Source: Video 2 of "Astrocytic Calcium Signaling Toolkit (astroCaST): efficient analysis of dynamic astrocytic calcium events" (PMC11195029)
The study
The authors present software that takes fluorescence recordings of astrocytes through motion correction, denoising, background subtraction, event detection and clustering. Their own recordings are one-photon films, at 8 Hz, of acute mouse brain slices including the preBötzinger complex in the medulla, from Aldh1l1-Cre and Ai148D (GCaMP6f) mouse lines; they also used public two-photon slice and in vivo data.

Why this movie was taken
The file has no caption. The text cites supplementary material for an example of event detection and for comparing data with and without background subtraction; which one this file is remains unsure, as does the exact dataset. The frames show one greyscale field between black side bars, with no label, clock, scale bar or visible event outlines in the first and last frames. If it is a GCaMP6f recording, brighter means higher calcium. Many frames are repeats (about 210 distinct of 837). Frame interval and scale are not given for this file.

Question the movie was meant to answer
Where and when does fluorescence change across the field, and can separate events be told apart from the background?

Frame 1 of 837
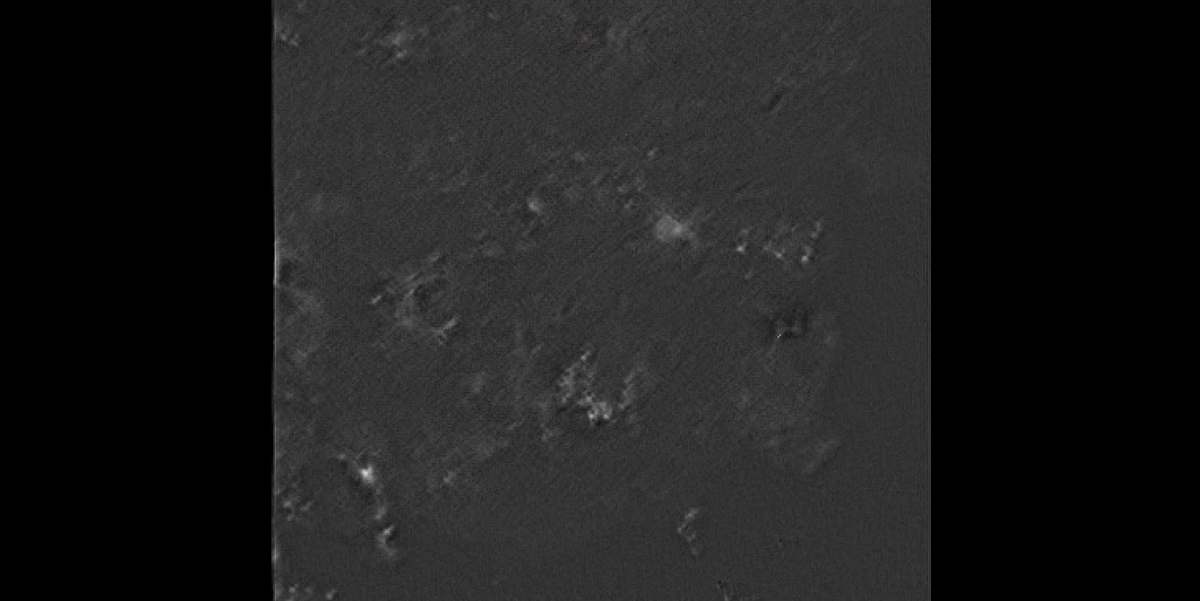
The tissue is most likely a network of astrocytes expressing the calcium sensor GCaMP6f, although this file does not confirm that. Each astrocyte has a small soma, thick branches and a spongy mass of fine processes that contact synapses and wrap blood vessels. In astrocytes generally, transmitters acting on Gq-coupled receptors produce IP3, which releases calcium from the endoplasmic reticulum. Calcium can also enter across the membrane of fine processes, so small compartments can signal without the soma (PMC8216559). Pumps then restore the low resting level, typically over seconds. The recording asks where and when such signals arise, and whether each stands apart from the background.

At the start, one compact, rounded patch with short extensions stands out and may be a soma with its proximal branches holding raised calcium. The granular clusters and a curved band lie on some of the brightest tissue in the unsubtracted view of this same recording (companion Video 1), so they may be fine detail of steadily bright cells rather than active processes. The darker core beside the band glows diffusely there, so it need not be a vessel. The flat surroundings are tissue whose resting fluorescence has been subtracted, and dark spots can be places below their estimated baseline. A single frame cannot separate transient calcium rises from steadily bright structures.

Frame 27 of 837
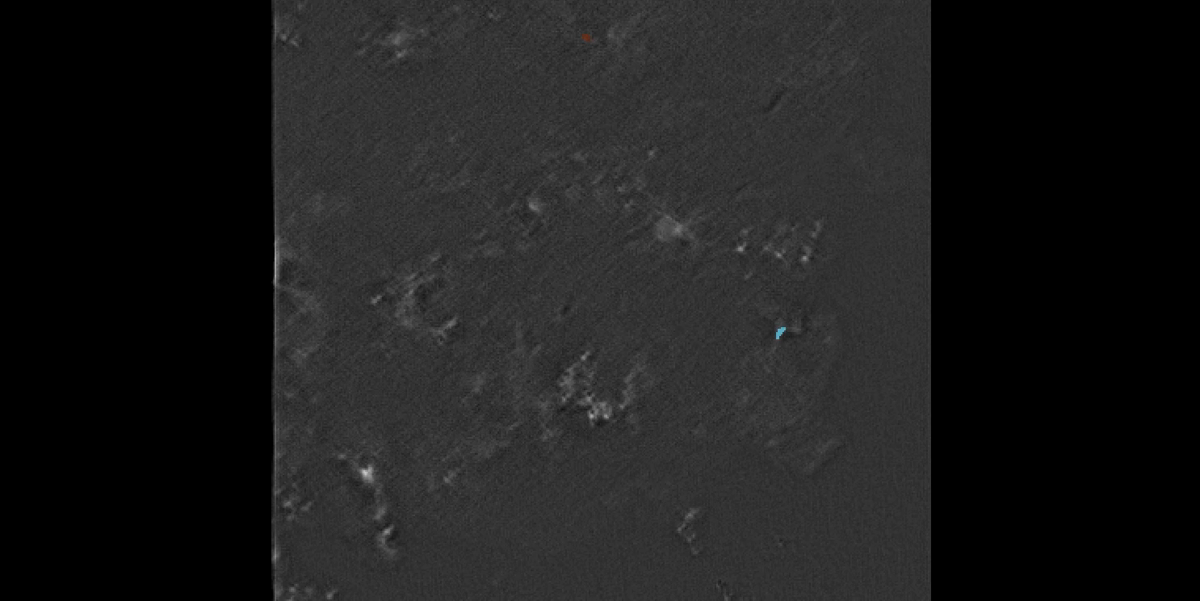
Two small sites, probably astrocyte processes, appear to be starting calcium rises. One lies on the short branched structure in the dark patch, near where its stalk begins, and the other near the upper edge of the tissue. At both, the software's coloured event mask grows from a few pixels to a small patch. Around the branched site the dark surroundings also lift toward background, so the tissue is probably recovering from below its estimated baseline as well as brightening locally. Release from the endoplasmic reticulum or entry across the membrane could start such a focal rise; the mask hides the signal beneath it, so neither can be inferred.

The soma-like patch dims slightly, which would fit calcium being pumped back into stores or out of the cell. These changes appear in one step after repeated frames, so their speed cannot be judged. The granular clusters and curved band barely change and go unmarked, which fits steadily bright structure better than active signalling at this moment.

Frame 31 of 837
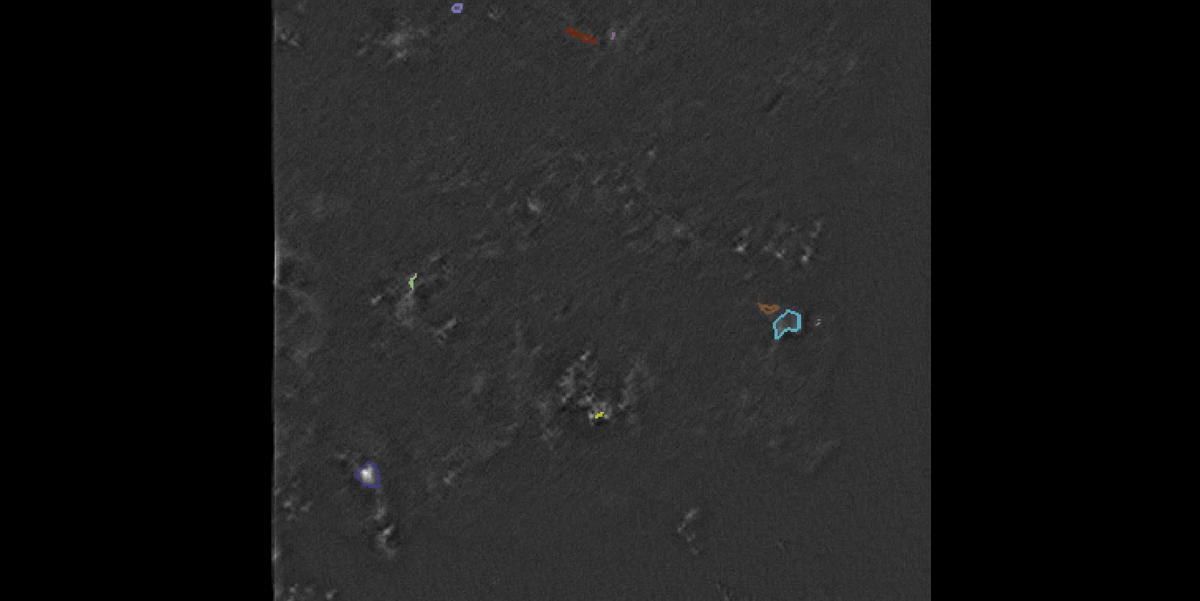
Calcium signalling is probably spreading to more sites while an earlier signal ends. On the branched structure, the detected event widens from a small patch to an outline around its rounded end, with modestly raised signal inside, as expected if calcium diffuses or triggers further release along neighbouring parts. The unsubtracted view also brightens here, by about 5%, while the field as a whole dims by about 2%, so this is a real local rise and not only recovery of the baseline. The adjacent site is marked as a separate event, though both could belong to one astrocyte. Near the upper edge, the event lengthens into a strip, perhaps following a process.

The soma-like patch fades almost to background while nearby granular spots persist. It also falls about 10% without subtraction, several times the field-wide loss, so a falling calcium transient is likelier than general dimming or loss of focus. It carries no event mark, so detection does not capture every change.

Small marks now appear within the curved band and granular cluster, so some of this tissue may be starting to signal. A bright spot in the lower tissue is also outlined. Whether these scattered sites share a trigger or fire independently cannot be told, because they appear in one step.

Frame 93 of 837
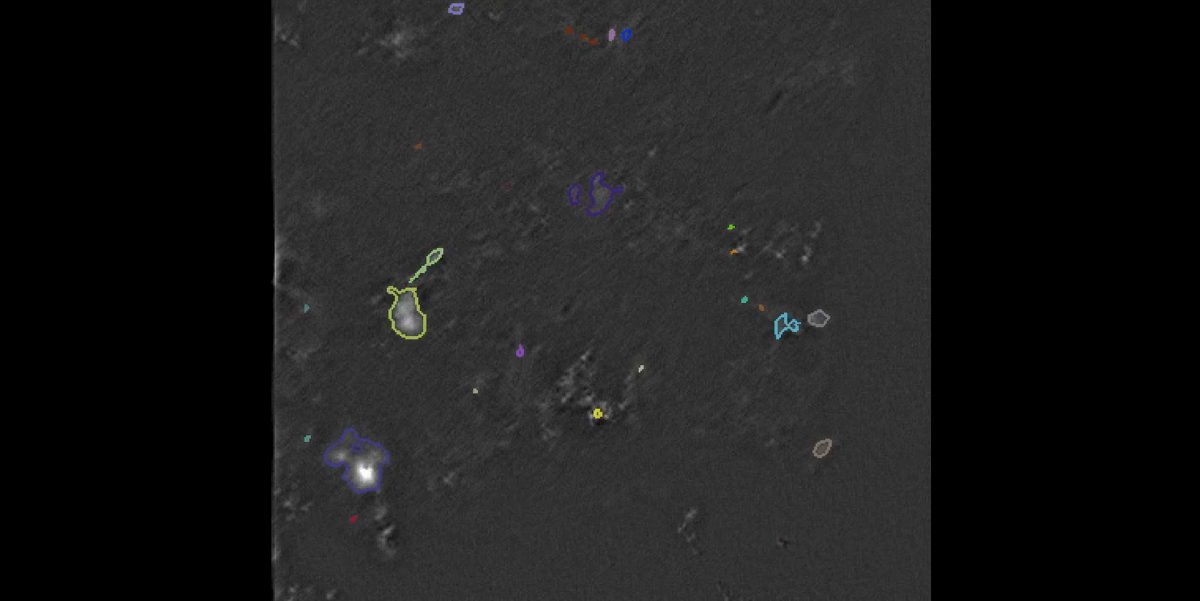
Calcium is now building across whole compartments, most likely by regenerative release: calcium and IP3 sensitise neighbouring IP3 receptors on the endoplasmic reticulum. In the lower tissue, the bright spot stays put as its signal extends quickly into one side, then more slowly into a second lobe, which brightens late. That order fits spread from a soma or thick branch into adjoining processes, although one or several astrocytes could be involved. Without subtraction the spot is already very bright and gains only about 6%, so this is a modest rise on a steadily bright cell.

At the curved band, a thin process-like strip is detected first. The neighbouring rounded body is then picked up at separate edge points, which merge, and it keeps brightening after its outline has nearly stopped growing. The strip may have triggered it, but the separate starts also allow independent activation. This rise shows that the band includes signalling astrocyte tissue, not just residual baseline.

Meanwhile, the events on the branched structure and along the upper strip shrink and fragment as calcium probably is cleared. A weaker patch in the upper-central tissue grows from scattered specks, so these sites are not synchronised.

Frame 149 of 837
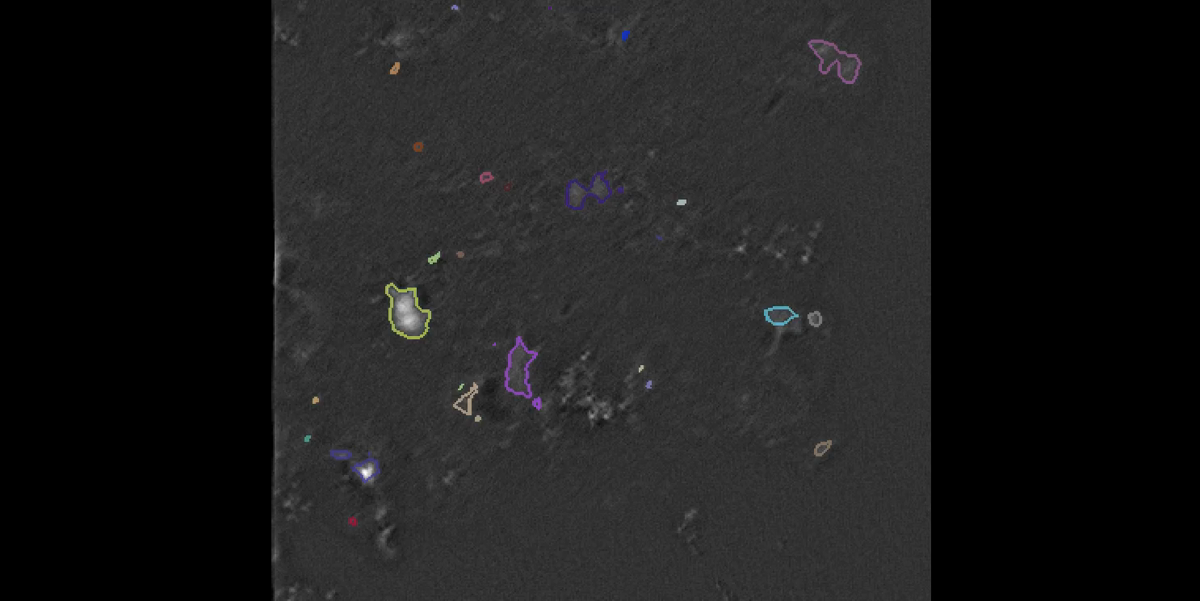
Compartments at several sites are still recruiting, while the oldest detected event contracts. At the bright lower site, the late second lobe and outer margins leave the outline first, and a detached strip and a shrinking bright core remain. The unsubtracted view hardly follows this: the core loses only about 4% and the lobe about 1%. Calcium clearance there is therefore slight, and much of the shrinkage probably comes from the background estimate catching up with a sustained signal. The rounded body at the curved band climbs slowly to a level top, its two lobes still bright, as its neighbouring strip wanes. Continued release balancing removal could sustain this.

Beside the granular cluster, a point-like event extends gradually in one direction into an elongated compartment, fitting release spreading along a process. Another site grows nearby. The tissue between them darkens only after subtraction, so that dark patch is baseline error and not movement. A new upper territory starts at two points that merge.

The event on the branched structure disappears and then returns at its upper end, suggesting renewed release there. The granular texture outlasts its small mark, so most of it is probably persistent structure.

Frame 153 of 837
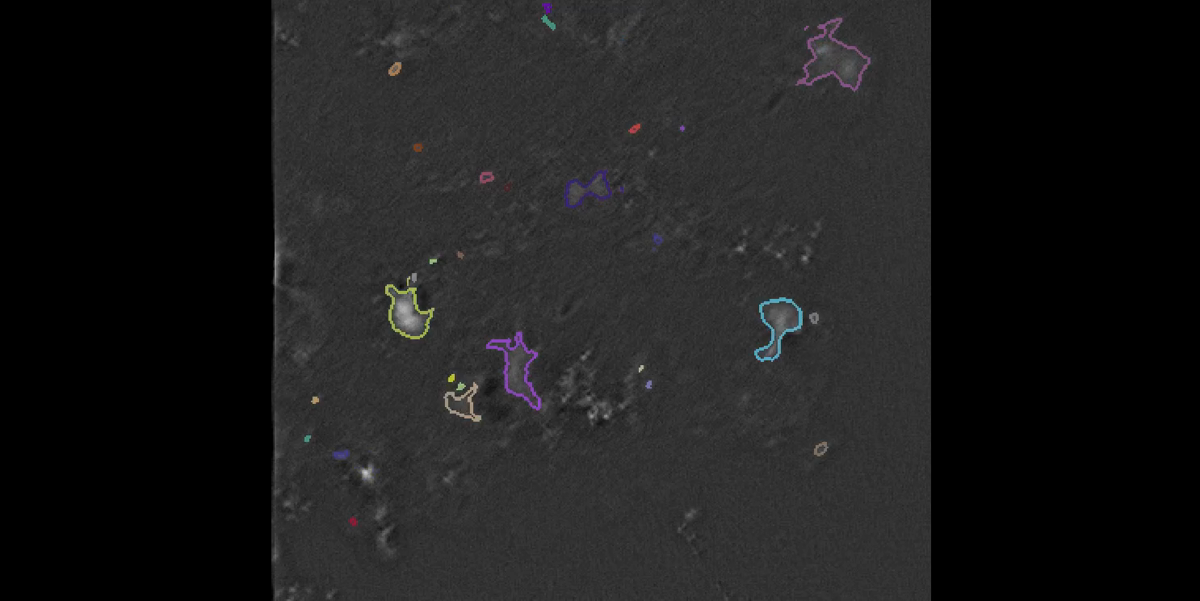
A renewed calcium rise now takes in most of the branched structure, probably one astrocyte's soma or thick branch and its attached process. The detected event expands from the upper patch into a rounded, brighter body joined to a narrow stalk. The stalk was already faintly visible, but the foot also brightens by more than a tenth without subtraction, so it joins the rise and does not merely cross threshold. The adjacent small event stays separate and shrinks, so it does not share this rise.

The two-point upper territory also brightens and sends out pointed extensions, as expected if release spreads into branches. Beside the granular cluster, the elongated event gains a side arm and fuses with small outlying spots, suggesting that local starts join into one compartment.

Other sites appear to recover, but mostly through the baseline. The lower core drops below detection in a single step and the rounded body at the curved band loses a corner, yet the unsubtracted signals fall only about 3% and 1%. The bright spot left in the lower tissue is therefore still largely the same raised signal. Several sites change together in this step, so some time may have been skipped and their speed cannot be judged.

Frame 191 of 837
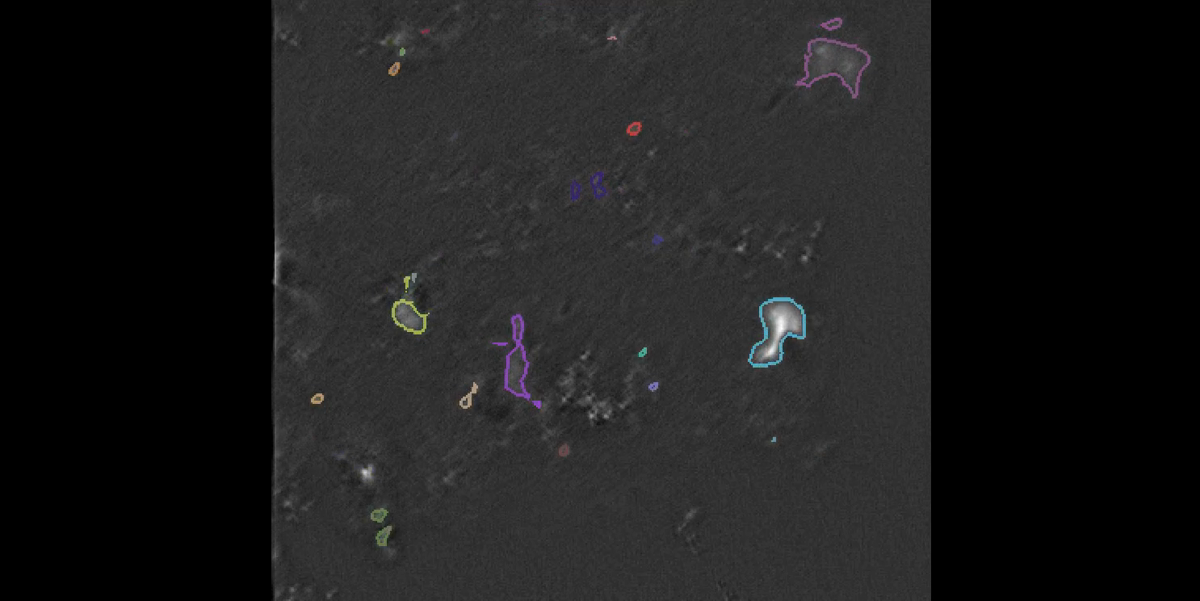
The branched structure, probably a soma or thick branch with its attached process, is mounting the strongest calcium rise so far here. Its outline widens slightly, mostly around the stalk and foot, then almost stops as the signal inside keeps climbing. The rise therefore intensifies within a confined compartment rather than invading neighbours, probably through self-reinforcing release from the endoplasmic reticulum. The initially dim stalk and foot become at least as bright as the rounded end, so the stalk clearly shares the rise, which threshold crossing alone would not explain.

Most earlier events shrink, but their calcium has not clearly recovered. The rounded body at the curved band loses its extensions and contracts to an oval core, the elongated compartment beside the granular cluster narrows and sheds its side arm, and the upper-central patch splits at its waist. The two-point upper territory loses a tip. Without subtraction these sites stay within about 2% of their earlier brightness, and the upper territory is at its brightest. Their outlines probably shrink because a background estimate absorbs lasting signals, which suggests that astrocytes stay active longer than the marks show. The lower spot alone declines, by about 5%. Two small new events appear below it, so activity remains unsynchronised.

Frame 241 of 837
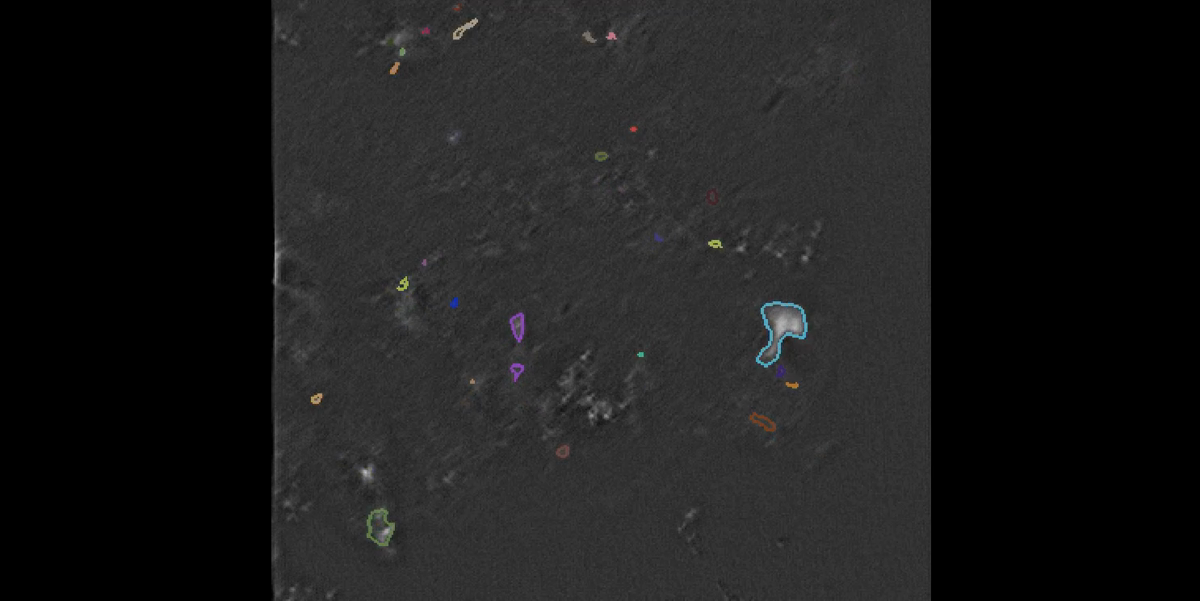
Calcium clearance begins to outweigh release at several sites, including the branched structure. That structure brightens a little further and stays bright at first, then dims; its stalk and foot narrow and fade before the rounded end, whose outline barely moves. The difference holds without subtraction, where the foot loses about 16% while the rounded end stays at its peak. A thin process, with more membrane and pumps per volume, would probably recover faster than a soma or thick branch, although release may also persist longer in the rounded end.

The rounded body at the curved band abruptly loses its event mark yet keeps a faint glow; its unsubtracted signal falls about 7%, so its calcium is decaying past threshold rather than stopping suddenly. The elongated compartment breaks at its middle, leaving two remnants. The far-upper territory fragments and disappears, but its unsubtracted brightness falls only about 2%, so its mark ends well before its signal does.

Activity still starts elsewhere: the two events below the lower bright spot meet and become one brighter compartment, and two points below the branched foot join into a strip. The lower spot looks steady here but loses about a tenth of its unsubtracted brightness, favouring a slowly decaying calcium signal over wholly fixed structure.

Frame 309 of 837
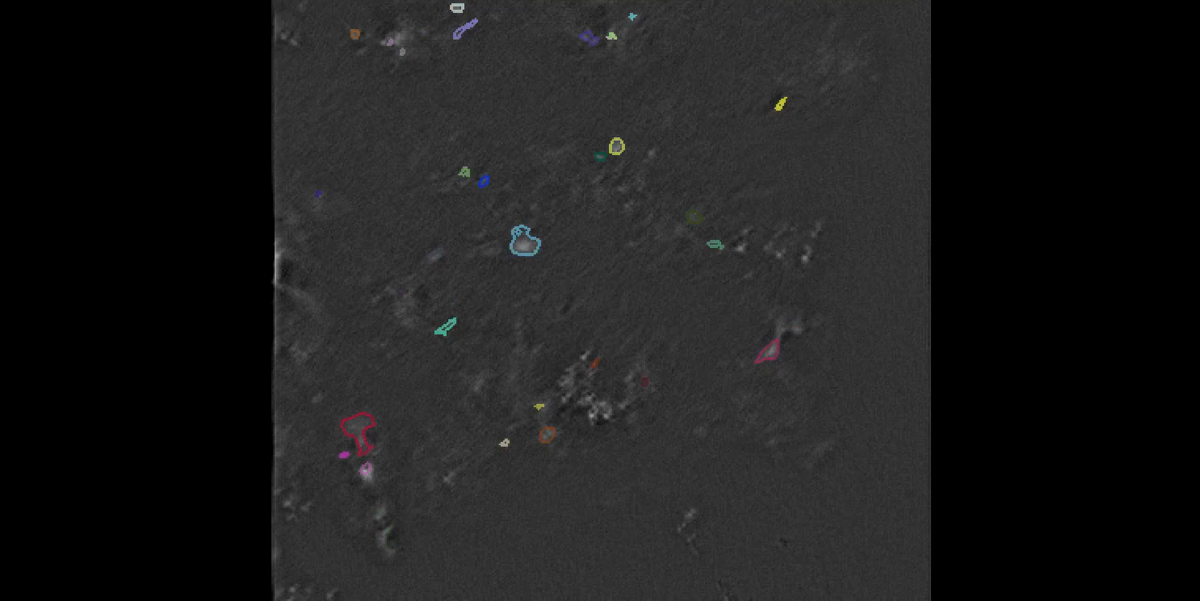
Calcium in the branched structure is now being handled separately in its parts. As clearance proceeds, the stalk and foot drop below detection first while the rounded end stays bright. The rounded end then collapses to a small mark and a faint glow, just as the foot rises again as its own event and grows into a pointed patch. Signal spreading out from the rounded end is therefore unlikely to explain this second rise. Local release from recovered stores, or entry across the membrane, would fit better.

Beyond the lower bright spot, the merged compartment pinches at its waist and fades to specks. On the spot's opposite side, a weak irregular patch becomes a broad head with a stalk pointing toward the spot, perhaps a neighbouring branch of the same cell. A new rounded body brightens abruptly in the central tissue, where little signal was visible before.

All event marks briefly vanish together while fluorescence persists, which is a detection gap rather than synchronous silence, so event identities across it are uncertain.

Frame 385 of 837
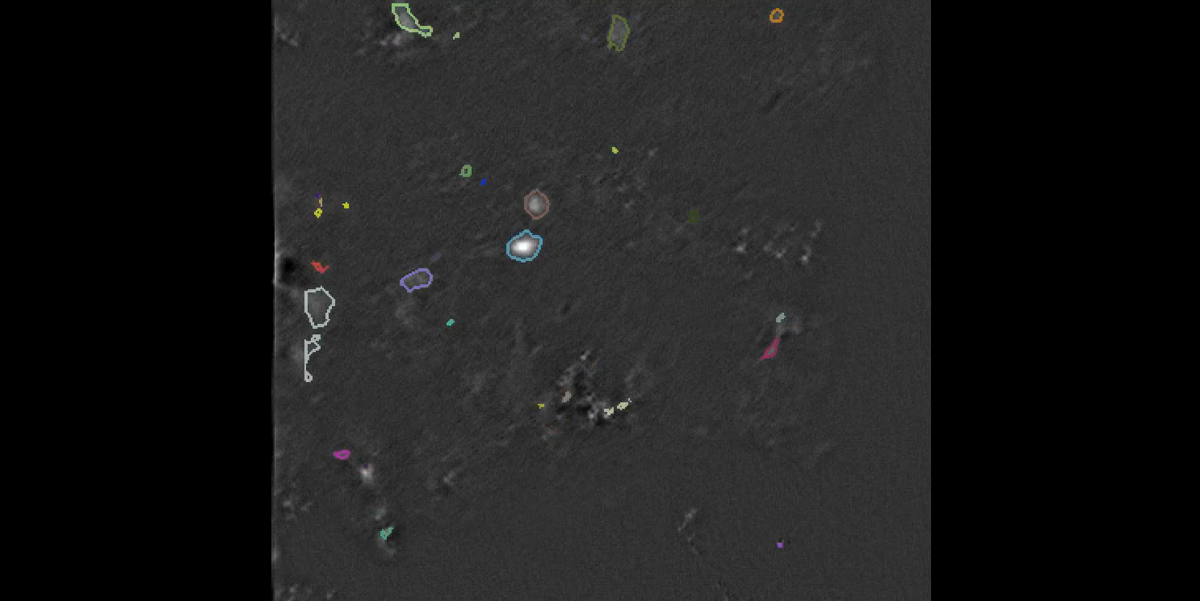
The central rounded body, probably an astrocyte soma or thick branch, now reaches the strongest calcium rise so far. Its signal climbs steeply, then holds near its peak while its outline rounds up but barely spreads, so release is intense but confined. As it nears that peak, a second rounded body starts beside it from a point, grows quickly and keeps brightening. Dark tissue separates the two. ATP release or gap-junction passage of IP3 can recruit neighbouring astrocytes, but coincidence is equally possible here.

Other territories form more gradually. Specks at the upper tissue edge fuse and extend a tail. An elongated compartment grows at the curved band where the thin strip was detected early on, so that process is probably active again. At the side edge, a compartment brightens with and without subtraction and is probably a true rise. The dark patch beside it deepens only after subtraction and does not dim in the unsubtracted view, so it is a baseline error next to brightening tissue, not movement.

Meanwhile, the head-and-stalk event shrinks and vanishes, and the branched foot narrows as its second rise is cleared. A small mark returns near that structure's rounded end, perhaps weak renewed release.

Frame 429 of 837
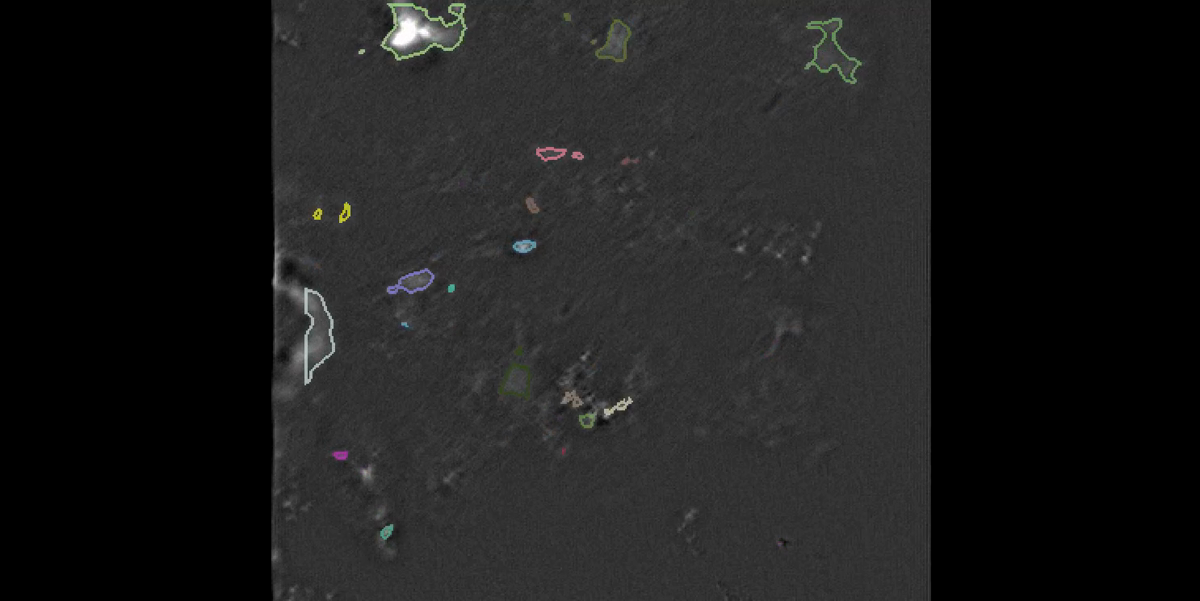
The territory at the upper tissue edge now mounts the dominant calcium rise, while the central pair recovers. Its forked outline expands quickly at first; growth then slows as the signal keeps climbing, and a separate flank spot finally joins it. Regenerative release through a soma or thick branch into its arms would fit, with the flank perhaps starting independently.

Both central bodies dim and shrink inward. The second started later but loses its signal about as soon, suggesting a weaker or briefer release. The branched structure's foot drops below detection, leaving a faint form.

Elsewhere recruitment is slow and weak. Scattered points in the far upper tissue fuse, after a brief setback, into a branched territory at the site of the earlier two-point territory, so that tissue is probably active again. A strip beside the granular dark patch broadens.

At the side edge, two events merge and brighten. Their straight side probably marks the detection limit, since signal continues beyond it in an arc around the neighbouring dark patch. That patch stays steady without subtraction, so the dark centre is a baseline error and the brightening arc is the active tissue.

